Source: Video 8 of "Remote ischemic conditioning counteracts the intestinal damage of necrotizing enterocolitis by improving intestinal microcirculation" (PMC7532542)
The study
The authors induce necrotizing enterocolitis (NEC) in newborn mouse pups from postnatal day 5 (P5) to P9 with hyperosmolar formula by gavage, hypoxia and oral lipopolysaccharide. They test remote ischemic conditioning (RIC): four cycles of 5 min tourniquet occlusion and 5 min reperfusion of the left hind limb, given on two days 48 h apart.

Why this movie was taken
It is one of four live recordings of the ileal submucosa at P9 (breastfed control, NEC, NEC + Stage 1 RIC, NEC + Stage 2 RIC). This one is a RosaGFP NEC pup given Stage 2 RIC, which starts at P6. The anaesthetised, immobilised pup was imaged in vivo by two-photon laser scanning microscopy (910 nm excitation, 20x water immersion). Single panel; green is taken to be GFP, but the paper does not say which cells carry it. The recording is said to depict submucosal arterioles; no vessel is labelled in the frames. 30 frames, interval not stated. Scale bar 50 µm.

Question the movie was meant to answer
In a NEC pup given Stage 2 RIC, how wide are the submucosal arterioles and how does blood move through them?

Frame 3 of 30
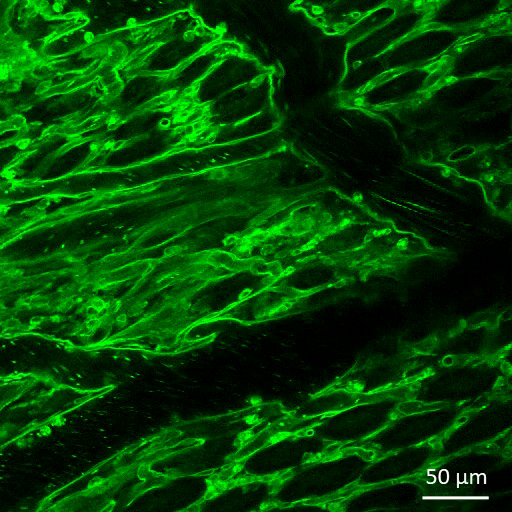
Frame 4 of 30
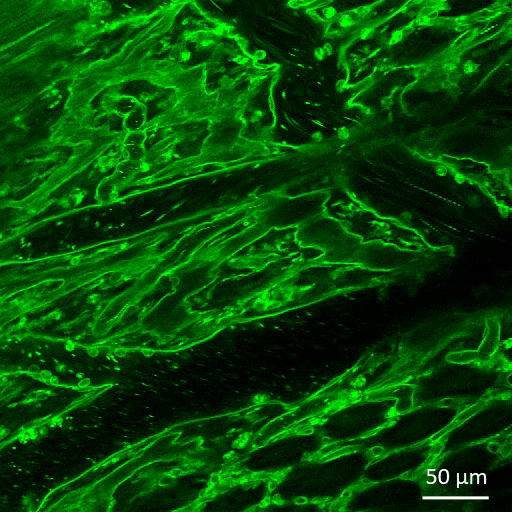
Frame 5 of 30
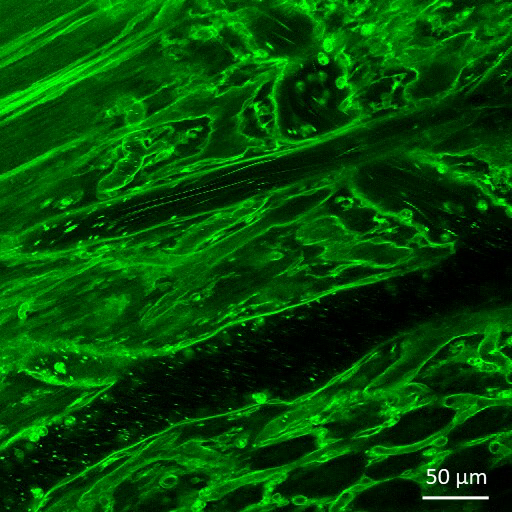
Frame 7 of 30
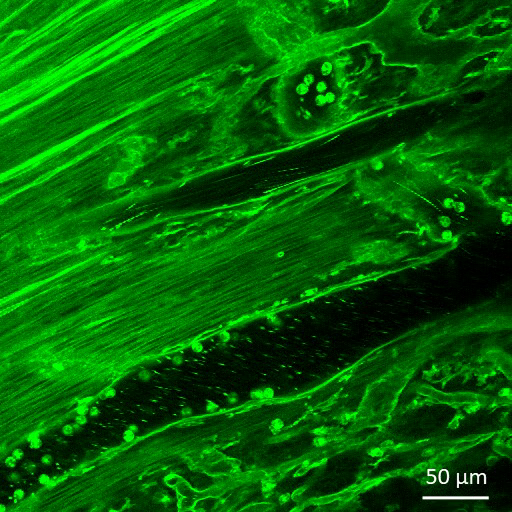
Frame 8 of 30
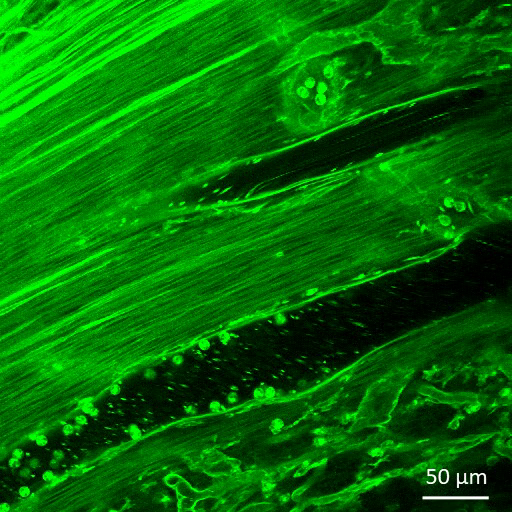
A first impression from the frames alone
The gut wall's depth shifts look rhythmic, recurring about every 3-4 frames, and probably sweep through the raster within a frame. The notes treat the plane shifts as irregular. In the sheets, deep cuts recur near frames 3, 6, 9, 12, 16, 19-20, 23, 26-27 and 30. In several events the late-scanned part of one frame is deep and then the early-scanned part of the next: the tributary opens in frame 19, then the upstream trunk is deep in 20; the tributary mouth opens in 26, then the upstream trunk opens in 27; frames 9-10 and 12-13 show it more weakly. If scanning runs downward, this is a brief push crossing the frame boundary, not a tilted wall. A short regular excursion suits breathing under anaesthesia, true or aliased; intestinal slow waves or peristalsis are alternatives. It would explain much of the apparent tilt and give a rhythm distinct from the two-frame flow alternation.

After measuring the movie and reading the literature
A steady rhythm nudges the gut through focus
In one live recording of a newborn mouse's gut, the tissue is briefly displaced about every 3.4 frames, and because each picture appears to be drawn from top to bottom a single nudge can start at the bottom of one frame and finish at the top of the next; whether breathing or the gut's own muscle causes it was not tested.

The cause of this rhythm cannot be tested from the files: there is no breathing trace, no frame time and no measure of strain in the wall. What can be tested is the motion, in one movie of one pup.

The gut wall does not shift at random. With rows used as clock ticks, brightness shows eight pulses, at about 3.0, 6.5, 9.7, 12.8, 16.3, 19.8, 23.4 and 26.8 frames, period 3.39 ± 0.03. A brightness-free structure score clearly supports six of the eight, is marginal for one, does not support the one at 6.5, and shows a ninth at 30.1 that brightness barely sees. Frame shuffles never matched the brightness rhythm in 1000 tries; structure gives p = 0.014 and 0.03. These values are somewhat optimistic because detrending came first.

Timing fits a downward raster (R2 0.28) better than simultaneous rows (0.20) or upward scanning (0.07). When the bottom of one frame is deep, the top of the next tends to be (r = 0.62), the top of the same frame hardly (0.16). The exact factor is loose, and the row-shuffle test is weak because it also gives low p in movies without a rhythm. Five of eight pulses lie near a frame boundary; the passage into the next frame is clear in two, weak in two and only seen by eye in one. So the reader's 19-20 event is firm and 26-27 less so.

The pulse does not replace the tilt: quiet frames still show muscle at upper left. Slow plane changes near 7 and 16 and the late drift are separate.

As for the driver, 1.27 µs per pixel allows at most about 53 pulses per minute at native 512x512, and perhaps 23 with recalled overhead. Fast adult breathing under light isoflurane (174-259/min) would have to be aliased, which fits badly. Depressed breathing suits the short pulse and long rest; adult slow waves, 37-40/min, suit the rate. I lean to breathing, 50 to 30, as inference.

None of five other movies repeats it firmly; Video 15 hints at it (p = 0.043, uncorrected), and Videos 5, 6, 7 and 16 do not. Nothing links it to the conditioning.

Fig. 4, the Methods and the supplement passages do not report it; Fig. 6 and the supplementary figure images were not viewed. The nearest paper, PMC3543396, already describes such motion in mouse gut. What is left as new is the regular, sub-frame timing in this recording. That vessel width should be read only from quiet frames is a caution, not something measured here.

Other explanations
1. Slow-wave-paced contraction of gut muscle, about 30%. For: adult mouse 37/min ex vivo, about 40/min awake, inside the possible range. Against: pulses are brief with long rests; no contraction or strain was measured; neonatal rate not found. Synchrony across under 400 µm does not exclude it.
2. Other passive movement of the held loop or stage, about 10%. Not tested.
3. Aliased fast breathing or heartbeat, about 4%. Against: best faster alias R2 0.056 versus 0.301.
4. Manual focusing or stepped z series, about 3% for the pulses. Against: sub-frame pulses, 5.6% CV. Refocusing remains open for the slow shifts at 7 and 16.
5. A real tilt or wave moving up the field at raster speed, about 2%. Not formally excluded.
6. Chance, about 1%. Shuffles in checks, with the caveats given.
7. Permanently tilted wall: also true. Upper left keeps muscle in most quiet frames, so the pulse explains tilt only in pulse frames, not 'much of' it.

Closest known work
Nearest: PMC3543396 (opened, passages): two-photon movies of living mouse tissue including gut myenteric plexus, spoiled by respiratory and muscular motion and filtered by a frame dissimilarity score. Same: kind of artefact, organ, and idea of an odd-frame score. Left as new: only that in this one published blood-flow movie the displacement is regular (8 pulses, about 3.4 frames) and can be timed within the frame. PMC7187339 (opened, passages): review of breathing, peristalsis and intraframe artefacts. PMC10164931 (opened, passages): abdominal organs rhythmically displaced by breathing on upright microscopes. PMC6918740 (opened, passages): same group's earlier pup preparation. PMC7817771 (opened, passages): adult mouse gut contraction rate. PMC8493718 (opened, passages): adult anaesthetised breathing rate.

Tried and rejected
Whole-frame correlation cannot resolve pulses within a frame. Simultaneous and upward row timing fit brightness worse; left and right halves both prefer downward (0.239 vs 0.166; 0.162 vs 0.131). Aliases up to 3 cycles/frame rejected. A check returned no output and was replaced by a check. Searches for LSM710 frame time, anaesthetised pup breathing and neonatal slow waves gave nothing usable. Not run: a shuffle repeated before detrending, a smoothness-preserving row test, and a strain measurement.

